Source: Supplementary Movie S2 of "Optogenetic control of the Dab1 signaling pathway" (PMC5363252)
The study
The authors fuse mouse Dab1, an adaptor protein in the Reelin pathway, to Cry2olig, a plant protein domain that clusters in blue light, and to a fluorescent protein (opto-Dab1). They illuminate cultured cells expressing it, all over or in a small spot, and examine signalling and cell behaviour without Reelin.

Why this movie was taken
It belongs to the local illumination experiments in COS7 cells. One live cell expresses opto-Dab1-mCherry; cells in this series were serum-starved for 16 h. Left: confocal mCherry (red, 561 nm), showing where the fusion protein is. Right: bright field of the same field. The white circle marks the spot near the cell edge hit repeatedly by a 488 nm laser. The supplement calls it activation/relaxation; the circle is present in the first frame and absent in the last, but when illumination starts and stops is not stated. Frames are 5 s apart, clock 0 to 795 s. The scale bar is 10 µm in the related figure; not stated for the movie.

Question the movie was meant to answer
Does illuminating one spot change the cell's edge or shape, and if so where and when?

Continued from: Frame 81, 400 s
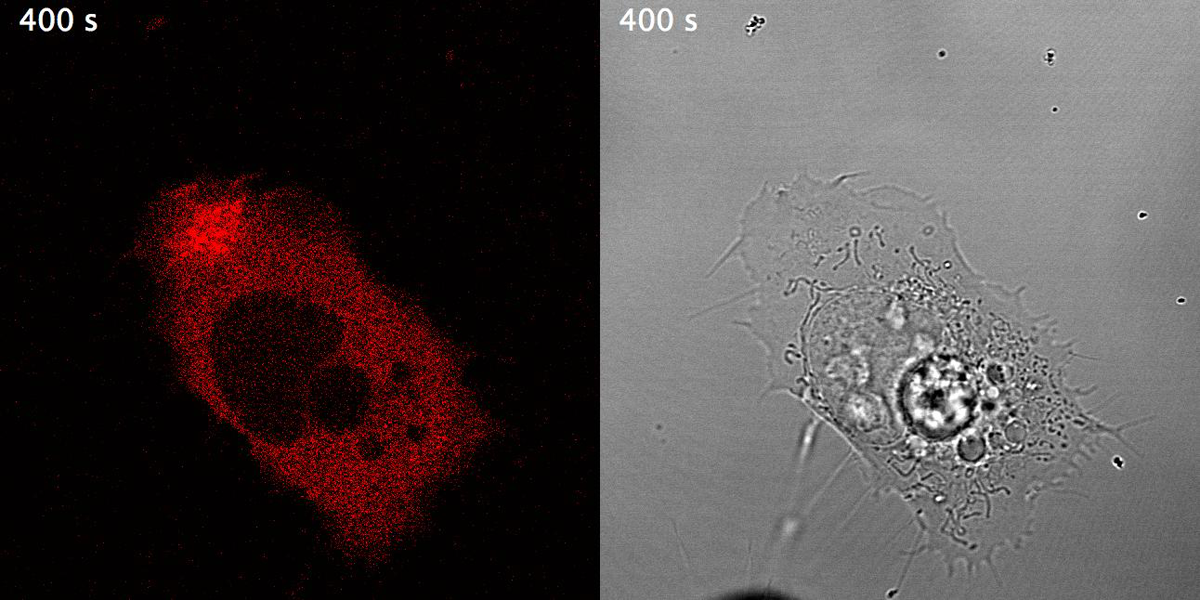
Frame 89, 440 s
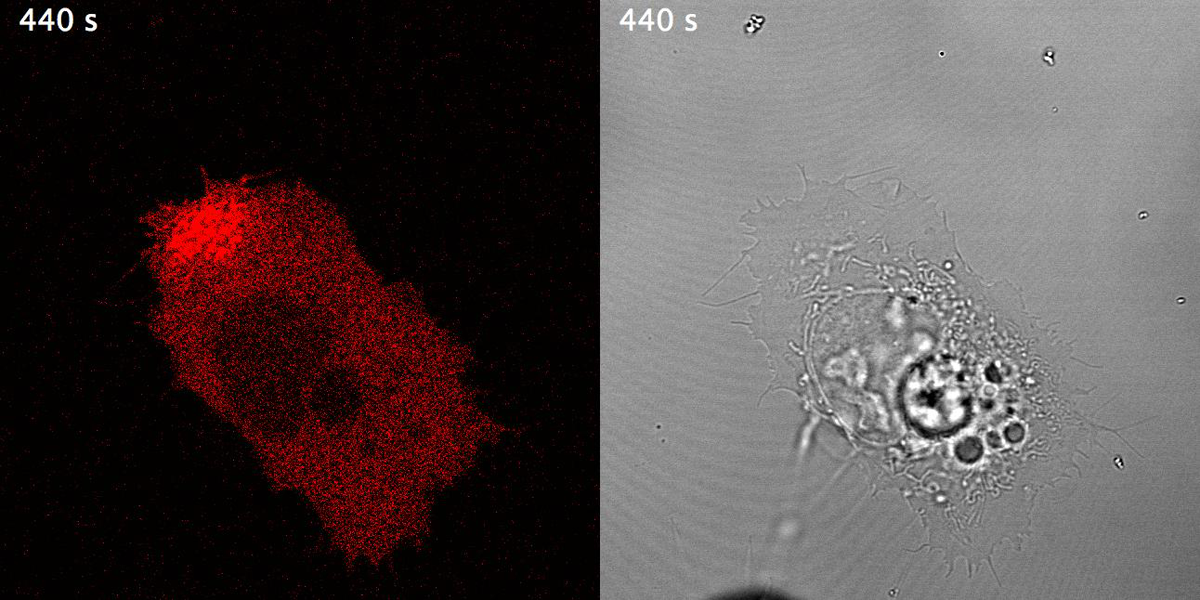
The cell retracts its protrusion at the target in the 40 s after the circle goes, continuing a retreat that began shortly before. The outer rim draws back by another 2-3 µm (if the bar is 10 µm), fastest up to about 420 s, so by 440 s the apex has lost some 5 µm since 375 s and a shallow, spiky hollow cuts into the circle's former outer edge. The spikes are probably retraction fibres or filopodia left as the sheet withdrew, and they carry opto-Dab1. The margin still lies outside its starting position, so this is partial relaxation of shape. Loss of Dab1 signalling could contribute, but weak adhesion under tension, as in the earlier collapses, would do the same.

Opto-Dab1 stays concentrated at the target throughout, so the edge retreats before the clusters disperse. The patch softens and dims only slightly to about 425 s. Its sharp brightening by 440 s coincides with a focal shift toward the substrate: the nucleus and vacuoles fill in with signal while marginal fibres sharpen. This is therefore not evidence of new recruitment. In this low section the neighbouring lamella matches the cell body, supporting thinness rather than depletion as the reason it looked dim, yet the patch is nearly three times brighter than both, with coarse grains and short streaks.

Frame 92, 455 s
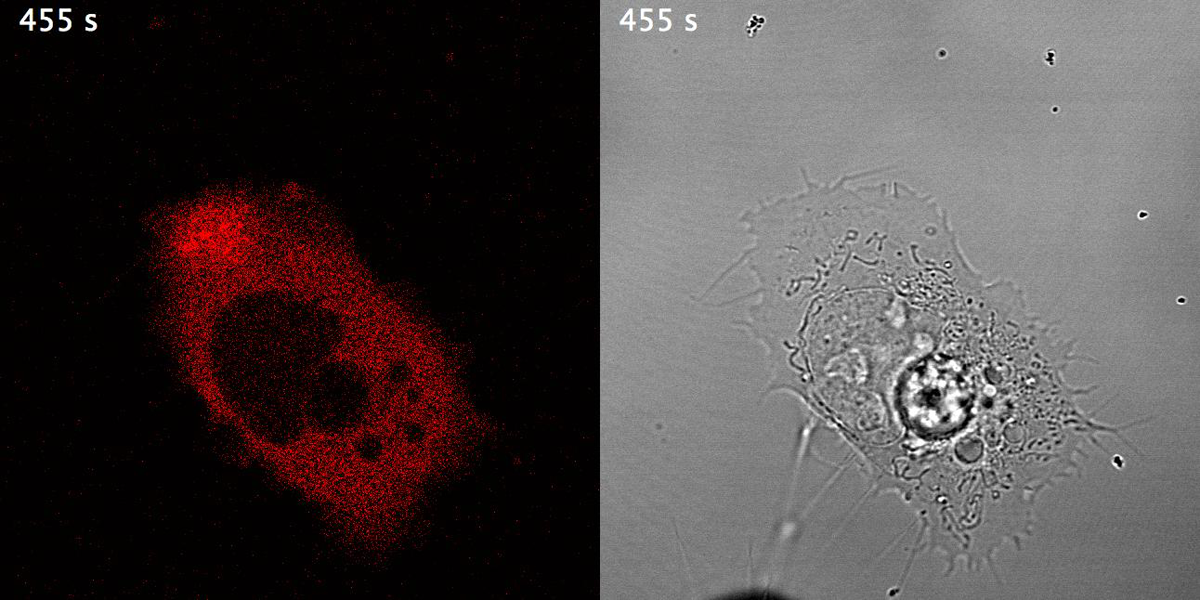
Opto-Dab1 probably remains clustered at the target; its apparent loss here is mostly a change in the height being imaged. The patch stays dense, with coarse grains and short streaks, through 450 s, then looks dimmer and smoother at 455 s. Over those same seconds the nucleus and vacuoles become sharp dark voids again and marginal detail changes, as expected if focus rises out of the thin sheet into the thicker cell body. Compared with 425 s, a similar height, the patch is only slightly weaker (about 2.3 against 2.4 times the perinuclear signal). The whole lamella lies near the substrate, so brightness in a low section does not show that the clusters sit on the membrane.

The retraction at the target has stopped: the shortened, spiky margin holds its new position, well inside its furthest reach at 375 s but still outside its starting line.

On the flank beside the nucleus, far from the target, the cell spreads a thin, rounded veil between two long retraction fibres that have been there from the start. It begins as a faint arc near 435 s and is a clear loop by 450-455 s, an edge response that needs no local illumination.

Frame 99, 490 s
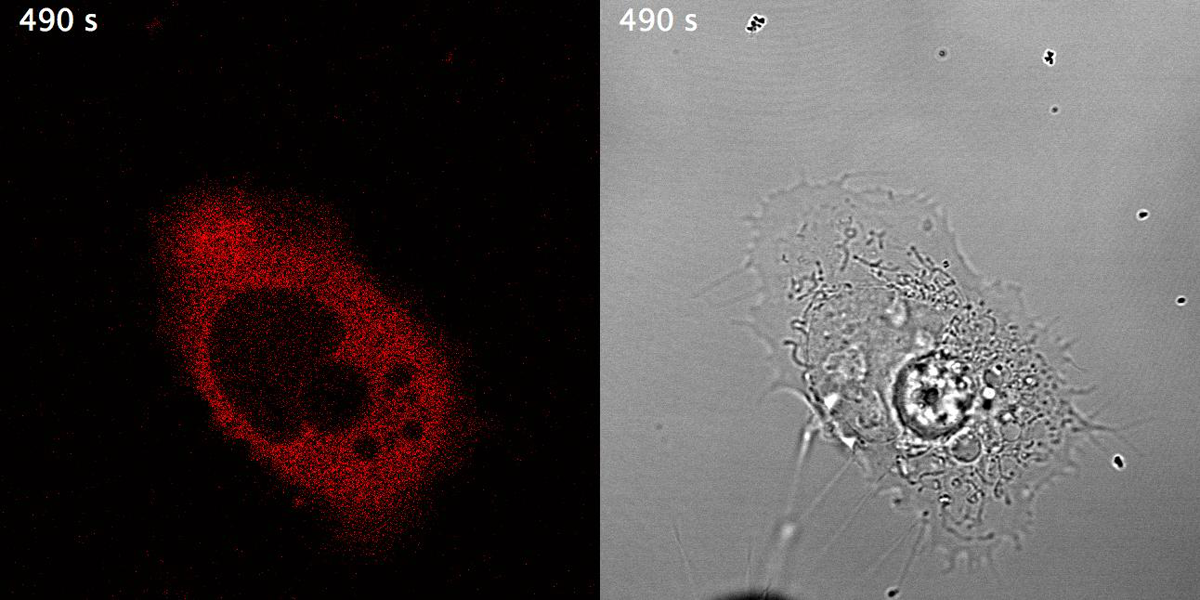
Opto-Dab1 is probably starting to disperse from the target, but rising focus contributes an unknown share of the loss. The patch still shows grains and a short streak at 460 s. It then dims and smooths gradually, from about 2.3 to 1.6 times the perinuclear cytoplasm, which keeps its earlier signal, and by 490 s it is a diffuse haze. About 95 s after the circle was last drawn, this suits Cry2olig clusters coming apart and the freed protein diffusing away. However, the neighbouring thin lamella also fades, by about a tenth, and in bright field the nuclear outline and marginal fibres lose sharpness, as expected if the imaged plane keeps moving up out of the sheet.

At the target the shallow, spiky hollow left by the retraction slowly fills, the margin regaining roughly 1-2 µm (if the bar is 10 µm) and becoming convex again. Edge advance therefore resumes while the clusters are fading.

On the flank beside the nucleus, the thin veil between the retraction fibres fails. It buckles at 470 s, curls into a bright refractile fold by 475-480 s and is pulled back toward the cell by 490 s, probably because it was poorly attached and under tension.

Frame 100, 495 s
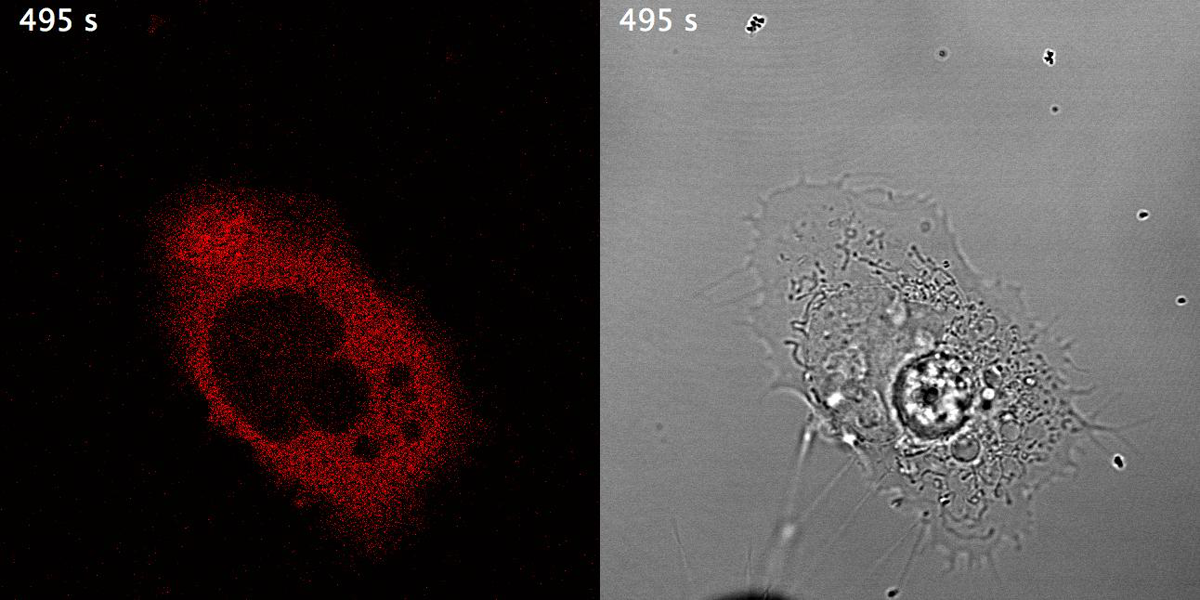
The cell does not measurably change at the target over these 5 s: the sheet keeps its outline, with the same spiky margin and no new ruffle or retraction. About 100 s after the circle was last drawn, part of the protrusion built during illumination is still in place, shortened from its furthest reach but outside the original margin. Existing adhesions and a slowly turning-over actin network could hold it without continued Dab1 signalling, but neither is imaged.

Opto-Dab1 remains enriched at the target, about 1.5 times the perinuclear signal, as a diffuse haze and looks slightly more compact than at 490 s. Fine marginal spikes and small spots within the sheet also become clearer in bright field, so a small focal shift is likelier than new clustering. This also cautions against reading the dimming up to 490 s as a pure dissociation rate. Slow dispersal remains plausible, since no coarse grains have returned, but a 5 s step cannot test it.

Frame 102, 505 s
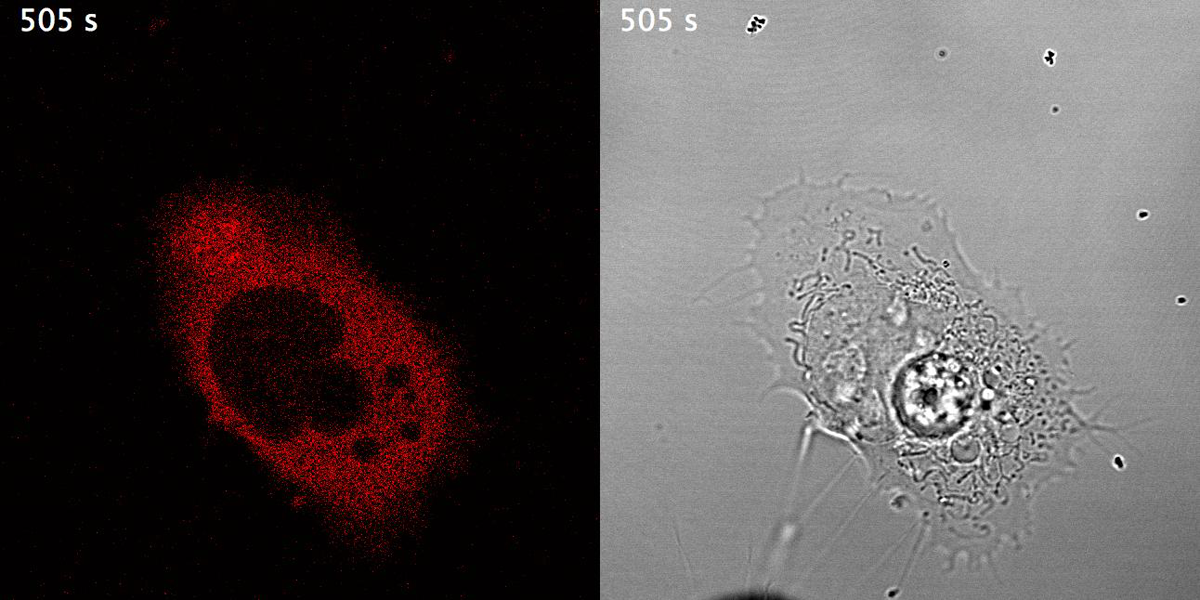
The cell holds the margin at the target for another 10 s: the spiky edge keeps its outline, with no clear ruffle or retraction, while mitochondria and small vesicles behind it make only minor shifts. The protrusion thus stays at its shortened but not fully relaxed extent about 110 s after the circle was last drawn.

Opto-Dab1 stays modestly enriched there as a compact haze with small dim gaps, perhaps vesicles excluding the protein. It neither disperses much further nor regains coarse grains, so any remaining loss of clusters is slow on this timescale.

On the flank beside the nucleus, the cell finishes taking back the folded veil. Its last refractile spot shrinks against the cell body and fades, and by 505 s a smooth, bright concave edge spans the bases of the retraction fibres. An arc of this shape is what membrane and cortical tension make between fixed anchor points, so the fibres are probably still attached and bearing load.

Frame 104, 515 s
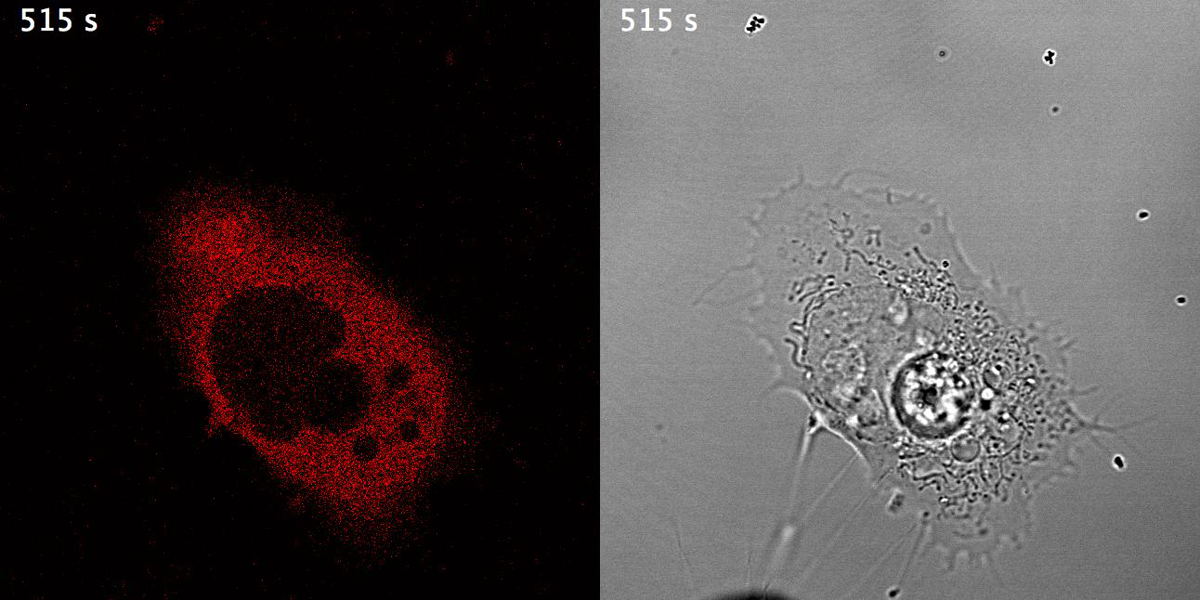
The cell is pushing out a thin veil of membrane on the free margin just beside the target. A faint, short arc already stands between spikes there at 505 s. By 510 s it reaches slightly farther sideways, and at 515 s it is a clearer curve with bare-looking sheet behind it. Weak actin assembly between the spikes could produce this, but the outward gain is tiny, and a slight focal change could reveal an existing edge. Opto-Dab1 does not visibly fill the veil, so clusters at that rim are not evidently driving it; residual signalling or spontaneous activity would fit equally well.

At the target itself, the spiky margin holds, and opto-Dab1 stays a modest haze with no clear further dispersal.

On the flank beside the nucleus, the concave edge stays taut and becomes brighter and smoother in bright field, while a dark spot forms at one fibre base and opto-Dab1 marks a small pointed corner there. The corner is probably where tension along the edge pulls on the anchored fibre, after the veil between the fibres was withdrawn.

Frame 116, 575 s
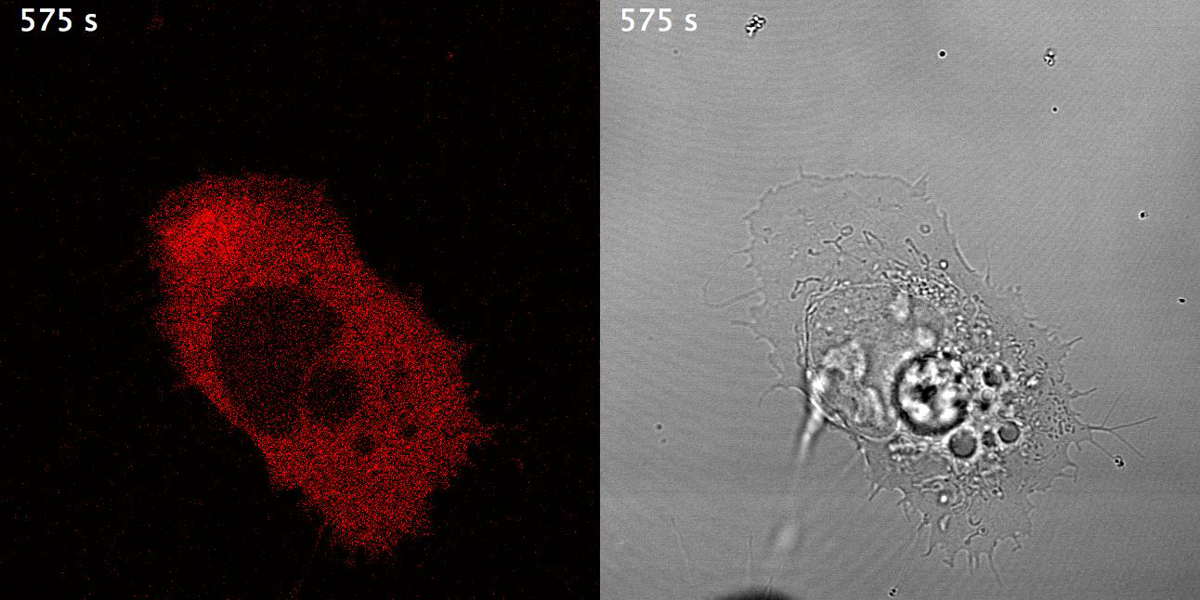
Opto-Dab1 is still enriched at the target about 3 min after the circle vanished, but less than before. The patch fades further to a faint haze by 545-565 s, then looks bright again at 575 s. That jump is a focal drop toward the substrate, since the nucleus, vacuoles and whole lamella fill with signal together. So much of the fading I had linked to dispersal was focal. The low plane now resembles that at 440 s, with the same nuclear signal: the patch exceeds the neighbouring lamella about 1.8-fold, against about 2.8-fold then, and is smoother, without the coarse grains and streaks. This fits gradual, partial dissociation of Cry2olig, provided the planes truly match.

The margin at the target roughly keeps its shortened extent, with no further large retraction. The thin veil beside the target widens into a smooth rim between spikes, visible by 555-565 s, before the focal shift, so it is a real if small gain. At 575 s the sheet behind it contains opto-Dab1 without a bright rim. Residual Rac-type signalling or spontaneous actin assembly could drive it.

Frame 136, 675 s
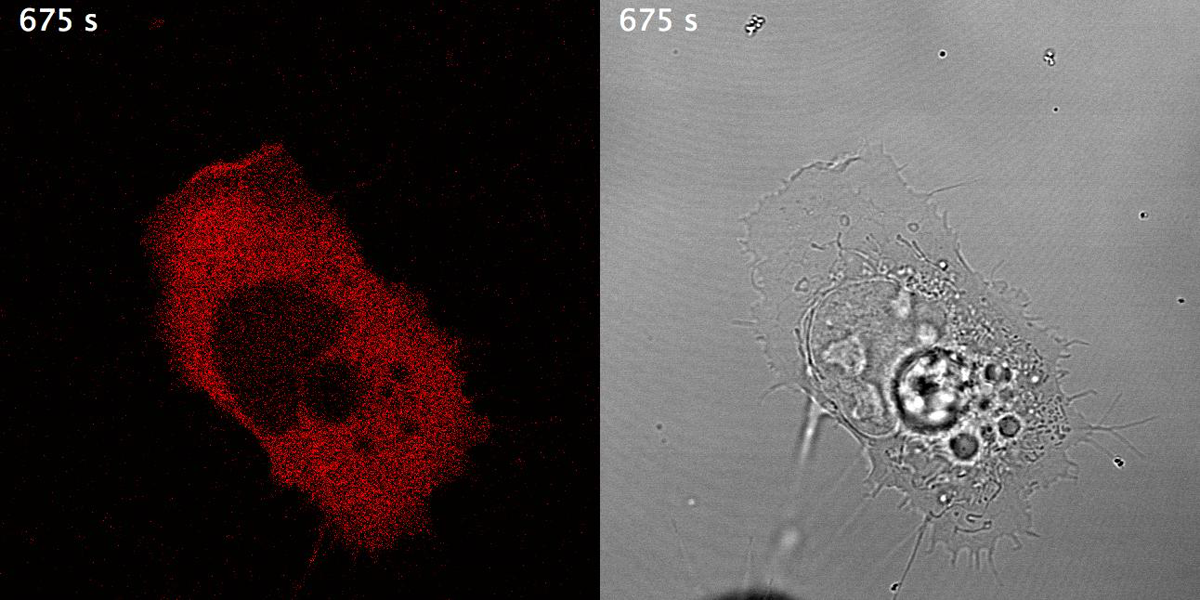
The cell extends a new lamellipodium just beside the former target, so edge remodelling outlasts the circle and shifts away from the remaining opto-Dab1 patch. The thin rim noted earlier bulges steadily from 575 to 640 s, by about 4-5 µm (if the bar is 10 µm), and becomes a narrower lobe. Its target-facing side then folds by 660 s and peels back by 675 s, leaving a pointed outer tip. Actin assembly probably drives the advance before tension folds a weakly attached front, as in the earlier cycles. Lingering Dab1/Rac signalling or spontaneous ruffling could sustain it.

Opto-Dab1 loses contrast at the target, from about 1.8-2 to 1.4 times the neighbouring lamella, blurring into broad, modest enrichment while the cell body and lamella stay well filled. The nuclear signal stays nearly constant from about 585 s, so this is better evidence for dispersal than the earlier focal dimming. Cry2olig clusters come apart in the dark in other work, though more slowly than those of a faster CRY2 variant (PMC5482817), so redistribution or local thinning may contribute. The late bright line follows the fold, so thickness can explain it without new clustering.

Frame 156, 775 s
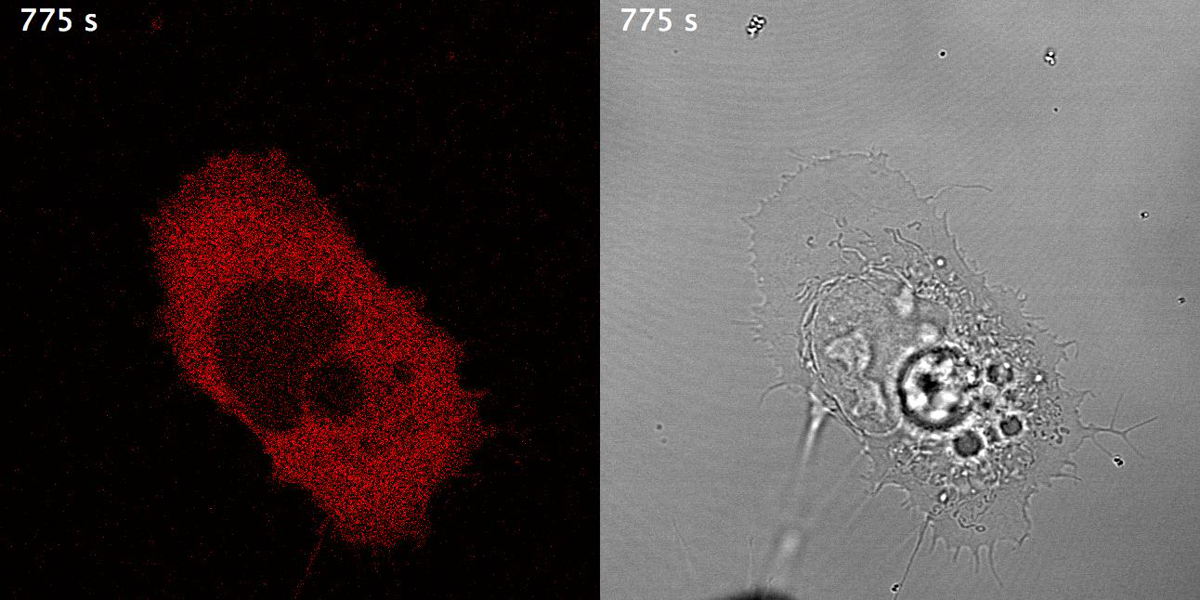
The cell repairs the folded side of its new lobe and settles into a broad, quiet front. The fold peels farther back by 690 s, notching the margin between the former target and the pointed tip. The tip then leans over the notch as a sharp ridge at 705-720 s, and the notch, still open at 725 s, fills in by about 735-745 s. Two small bumps remain on the front from 740 s and smooth out, and by 775 s the rim is evenly rounded with short spikes. Actin assembly probably restarted at the notch, then came into balance with tension, with the spikes perhaps marking attachment points.

Opto-Dab1 loses most of its remaining enrichment at the target, falling from about 1.4 to 1.2 times the neighbouring lamella by 775 s. The nuclear signal hardly changes, so a focal change explains this less well than before; cluster dissociation and diffusion are likely. More than 6 min after the circle vanished, the signal has largely relaxed, but the original hollow has not returned: the partial retraction around the end of illumination has been offset by regrowth. Adhesion could maintain the protrusion without clustered Dab1, though residual signalling is possible.

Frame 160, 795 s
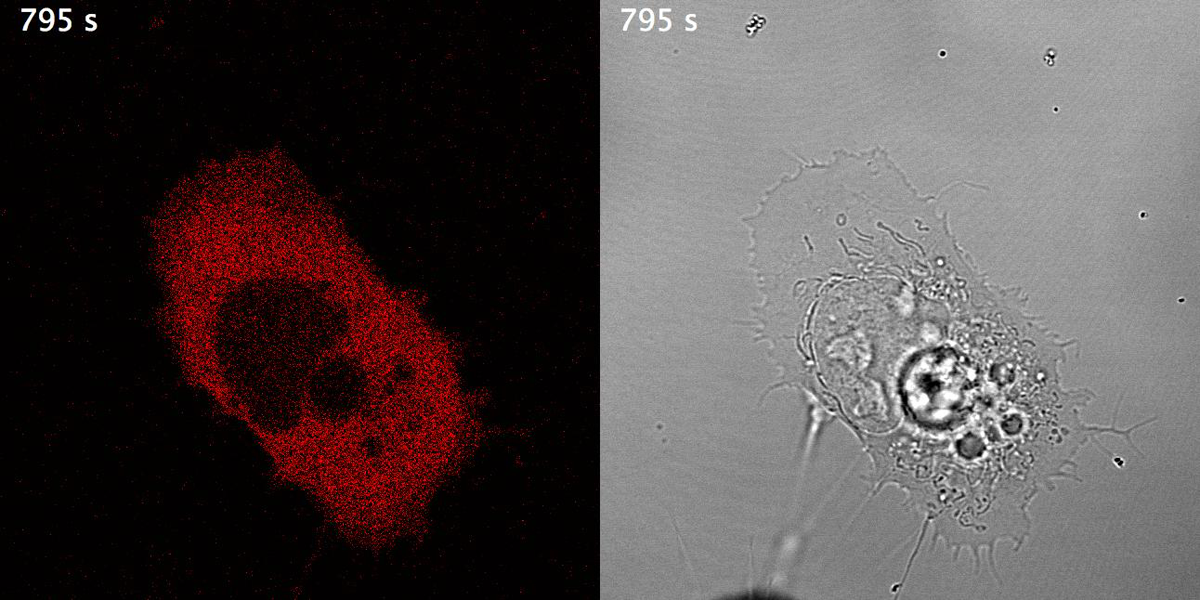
The cell ends the movie with a protrusion still in place and opto-Dab1 nearly back to its starting pattern. Over these 20 s the front makes only a small fold on its rim, seen near 785-790 s as a short thickened line with matching opto-Dab1, and slightly sharpens one corner. The original hollow does not return. Weak local actin assembly probably continues, balanced by tension.

Opto-Dab1 now fades smoothly toward the thin margin, with no grains and only about 1.2-fold enrichment left at the former target. Part of this dimming may be focal, because the small vacuoles become clearer voids at the same time. Still, the loss of the dense mass seen at 400 s fits cluster dissociation and mixing into the cytoplasm.

Overall, the illuminated edge did change: it ruffled within about 30 s, cycled, then spread beyond the spot. It gave back some 5 µm at the apex between 375 and 440 s, around the end of illumination, then regrew from about 450 s and more strongly beside the spot after 575 s. Shape thus relaxed only in part and for a time, while the signal relaxed over about 6.5 min. One cell with spontaneous ruffles cannot by itself prove that Dab1 clustering caused the response.

